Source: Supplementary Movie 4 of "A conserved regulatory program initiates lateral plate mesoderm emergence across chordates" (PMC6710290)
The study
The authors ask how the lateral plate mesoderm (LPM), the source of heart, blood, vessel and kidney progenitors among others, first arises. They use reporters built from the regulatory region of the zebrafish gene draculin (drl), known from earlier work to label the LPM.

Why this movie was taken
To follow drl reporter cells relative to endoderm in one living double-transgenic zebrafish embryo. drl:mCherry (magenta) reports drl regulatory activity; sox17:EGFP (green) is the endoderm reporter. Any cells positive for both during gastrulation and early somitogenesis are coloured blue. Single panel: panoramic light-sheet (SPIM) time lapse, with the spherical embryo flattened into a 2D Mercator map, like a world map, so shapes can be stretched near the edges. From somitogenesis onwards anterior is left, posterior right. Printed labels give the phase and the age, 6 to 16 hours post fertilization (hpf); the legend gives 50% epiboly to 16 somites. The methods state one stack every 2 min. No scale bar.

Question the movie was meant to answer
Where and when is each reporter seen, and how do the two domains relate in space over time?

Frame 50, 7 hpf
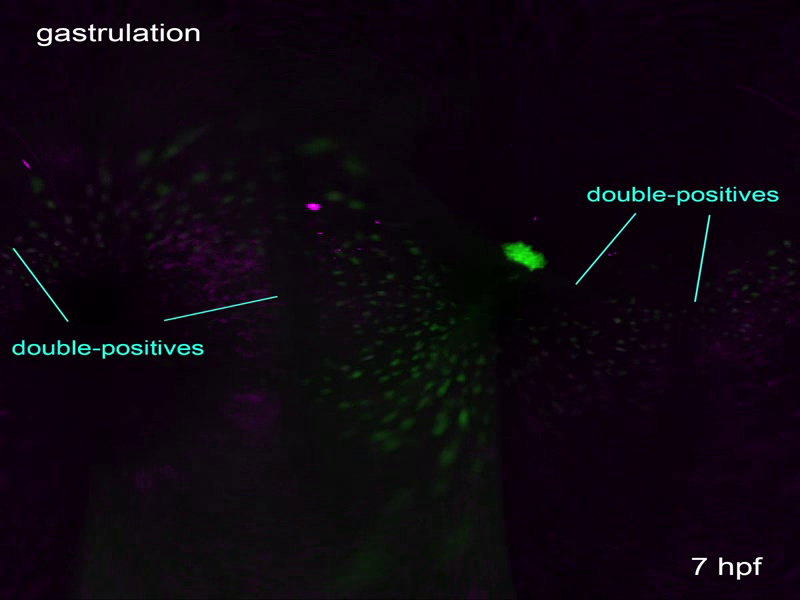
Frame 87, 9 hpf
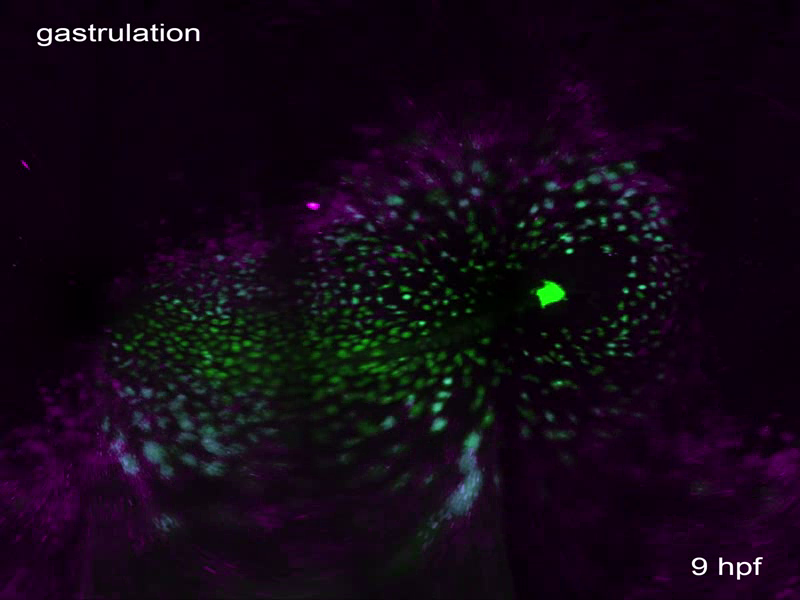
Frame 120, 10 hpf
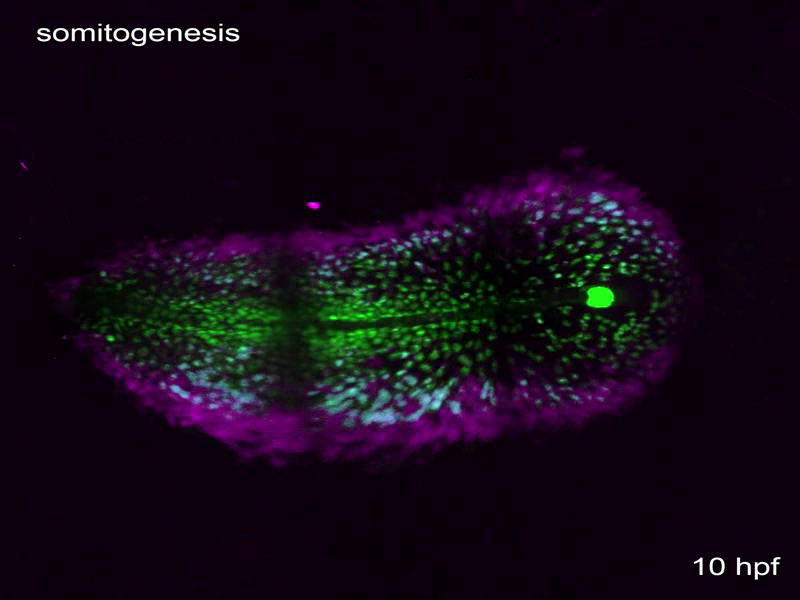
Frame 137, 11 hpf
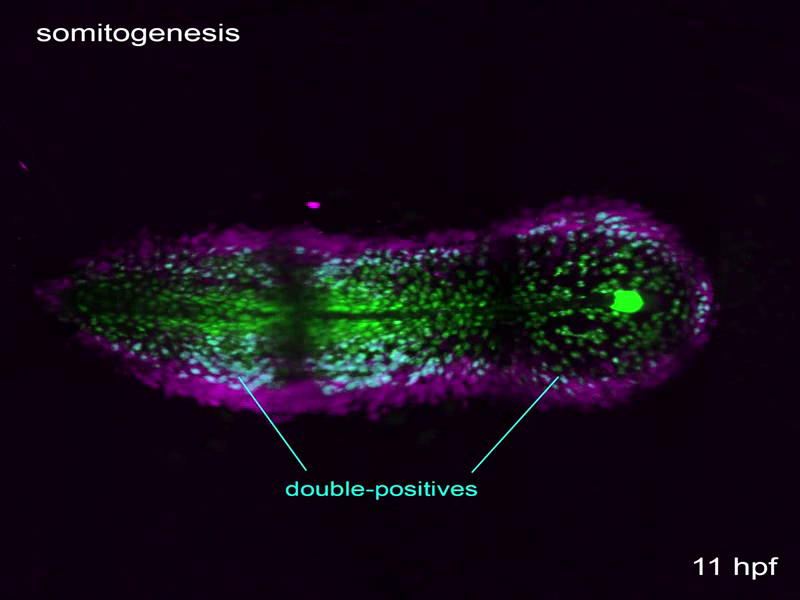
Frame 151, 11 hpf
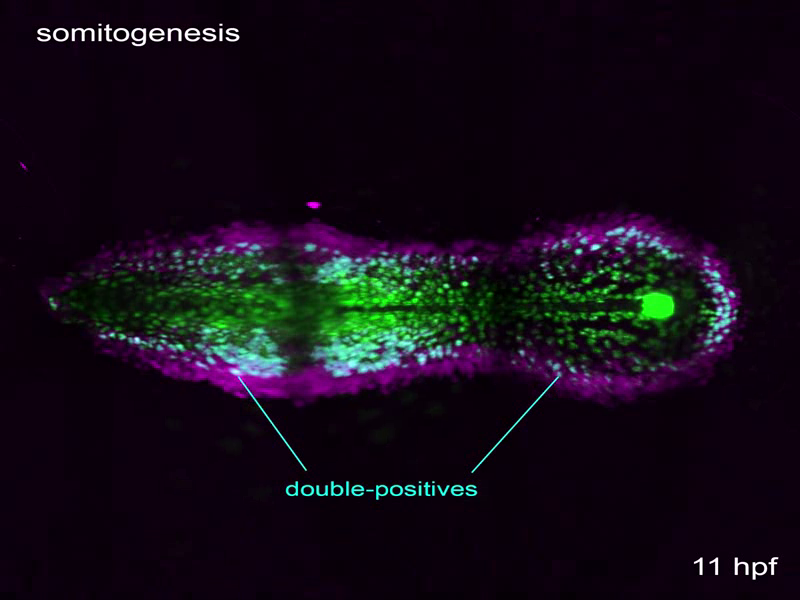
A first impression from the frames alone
A lateral endoderm class with drl history keeps its place through convergence. Seen: sox17:EGFP cells within and beside the drl belt are labelled double-positive from 7 hpf. By 9-10 hpf they lie between sox17-only medial endoderm and the drl-only rim. That order persists while the layers narrow, with little visible mixing. Known: early endoderm cells disperse individually by a random walk (PMC5450312), which should blur origin. Inference: drl history may mark ventrolaterally born endoderm, and dispersal may be too limited, or convergence too orderly, to erase that origin. The blue colouring makes the class look clearer, and mesoderm layered over endoderm could mimic part of it.

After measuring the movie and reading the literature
Lateral endoderm keeps order; its origin remains untested
In one zebrafish embryo, the early gut-layer cells that could be followed mostly kept their side-to-side order as the layer narrowed, but the blue colour marking an outer class mainly shows where they lie in the bright mesoderm band, and the film cannot show where they were born.

The test the interpretation needs could not be run. Whether drl history records ventrolateral birth depends on 7-9 hpf, and only 5 of 693 endoderm spots could be followed from frame 56 to 90. Nor can projections separate stacked cells. Birthplace, cause and fate are untested.

What is seen is narrower. In the head and trunk of one embryo, among the cells that could be followed from about 10 to 11 hpf (102 of 539), 96 of 98 pairs lying 12-20 px apart across the axis kept their order, as did 159 of 159 pairs at 20-35 px, while the tracked field narrowed from 193 to 115 px. From frame 90 it was 41 of 42 at 12-20 px (62 of 420 tracked). Blue/non-blue pairs over 110->151 kept order in 17 of 17. Adding noise to the tracks breaks order, so mixing would show. A linker simulation with strong uniform mixing left 7% of tracks complete; over the same 20 steps 37% were. Order is coarse: within 6 px, below one spot spacing, only 32 of 56 pairs kept it. Blue cells were also followed least (25 of 201), so this evidence is weakest for the class at issue.

The class itself is soft. Blue is an overlay that appears at frame 50, vanishes by 152-153 and early on paints empty background. Across frames 151/152 it is predicted by red around a cell (AUC 0.93) rather than by the cell's own red excess (AUC 0.59). Along trunk tracks 22 of 25 blue cells stayed blue, but in the tail only 1 of 7 did, and over 90->151 only 5 of 11. "Around the tail" is therefore not supported, although radial cell order there was kept (54 of 54 pairs). Green also leaks into red in this file.

Co-expression is nevertheless real: Movie 3 has no overlay and shows red at green cells beyond jittered controls, hardly related to green brightness. Positives sit among green-only cells; clustering is significant but mild.

The source already plots the double-positives (Fig. 2a-d) and ran time-pulsed drl:creERT2 tracing: endoderm labelling falls with later induction and rises towards caudal gut. After shield induction most caudal sections exceed 66% labelled, which does not fit a narrow lateral identity there. PMC5450312 puts the random walk before 90% epiboly, so late order is no conflict. What is new is only the late order counts.

My reading, about 70%: graded drl activity or perdurance (inferred), smooth convergence, and overlap with bright mesoderm sharpening the picture. A lasting lateral class: about 15%.

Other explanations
R1. Lasting lateral endoderm class marking ventrolateral birth (first reader), about 15%. For: trunk blue/non-blue pairs keep order (63 of 63, 17 of 17, 9 of 10 at 12-20 px) and 22 of 25 starters stay blue over 110->151. Against: tail blue kept in 1 of 7 and 9 of 19; blue over 90->151 kept in 5 of 11; positives and negatives intermingle in Movie 3; after shield induction most caudal gut sections are over 66% labelled. Missing tests: back-tracking over 7-9 hpf (tried, failed: 5 of 693) and 3D segmentation (needs raw stacks).
R2. Stacking only, no co-expression, about 5% for the whole movie, though a large part of the blue band after 10 hpf. For: AUC 0.926 for surround red; paired green-only frames at 14 hpf show no consistent red excess (late stage). Against: yellow cells in Movie 3, Cre tracing into endoderm, blue excess slightly above non-blue.
R3. Codec or display bleed-through: explains most local red contrast in this file, not Movie 3.
R4. Order is a tracking or survivorship artefact, about 10%. For: only 201 of 539 and 102 of 539 complete, fewer for blue. Against: in simulation sd 1.5 px/frame would leave 7% complete, observed 37%. But non-uniform mixing in the lateral cells is not excluded.

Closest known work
Nearest: PMC6710290 (opened; the source): same double-positives, layout and time-pulsed Cre tracing. Left as new: only the late order-keeping counts in one embryo. PMC5450312 (passages opened): random walk from shield to 90% epiboly, migration to the dorsal midline from 75% epiboly; no drl and no origin-memory test in passages read; compatible with orderly movement later. PMC13344959 (2026 preprint, passages opened): regional endoderm states at 8-10 hpf including posterior-lateral endoderm, and discussion of dorsoventral fate bias; similar idea of early regional identity, no drl hits about a drl endoderm class and no tracking of these cells in passages read.

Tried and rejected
Fixed 0.08 leak correction rejected: green-only frames gave about 0.2. Paired red excess in green-only versus flanking frames at 14 hpf: no consistent signal. Optical-flow tracking returned no output, replaced by local-median-flow linking. Back-tracking to 7-8 hpf failed. Normalised mediolateral position gave Spearman 0.27 at 88->110 although raw order was kept; probably a poor rim-derived midline on the stretched flank (inference). Overlay class at frames 50-71 rejected because it paints background.

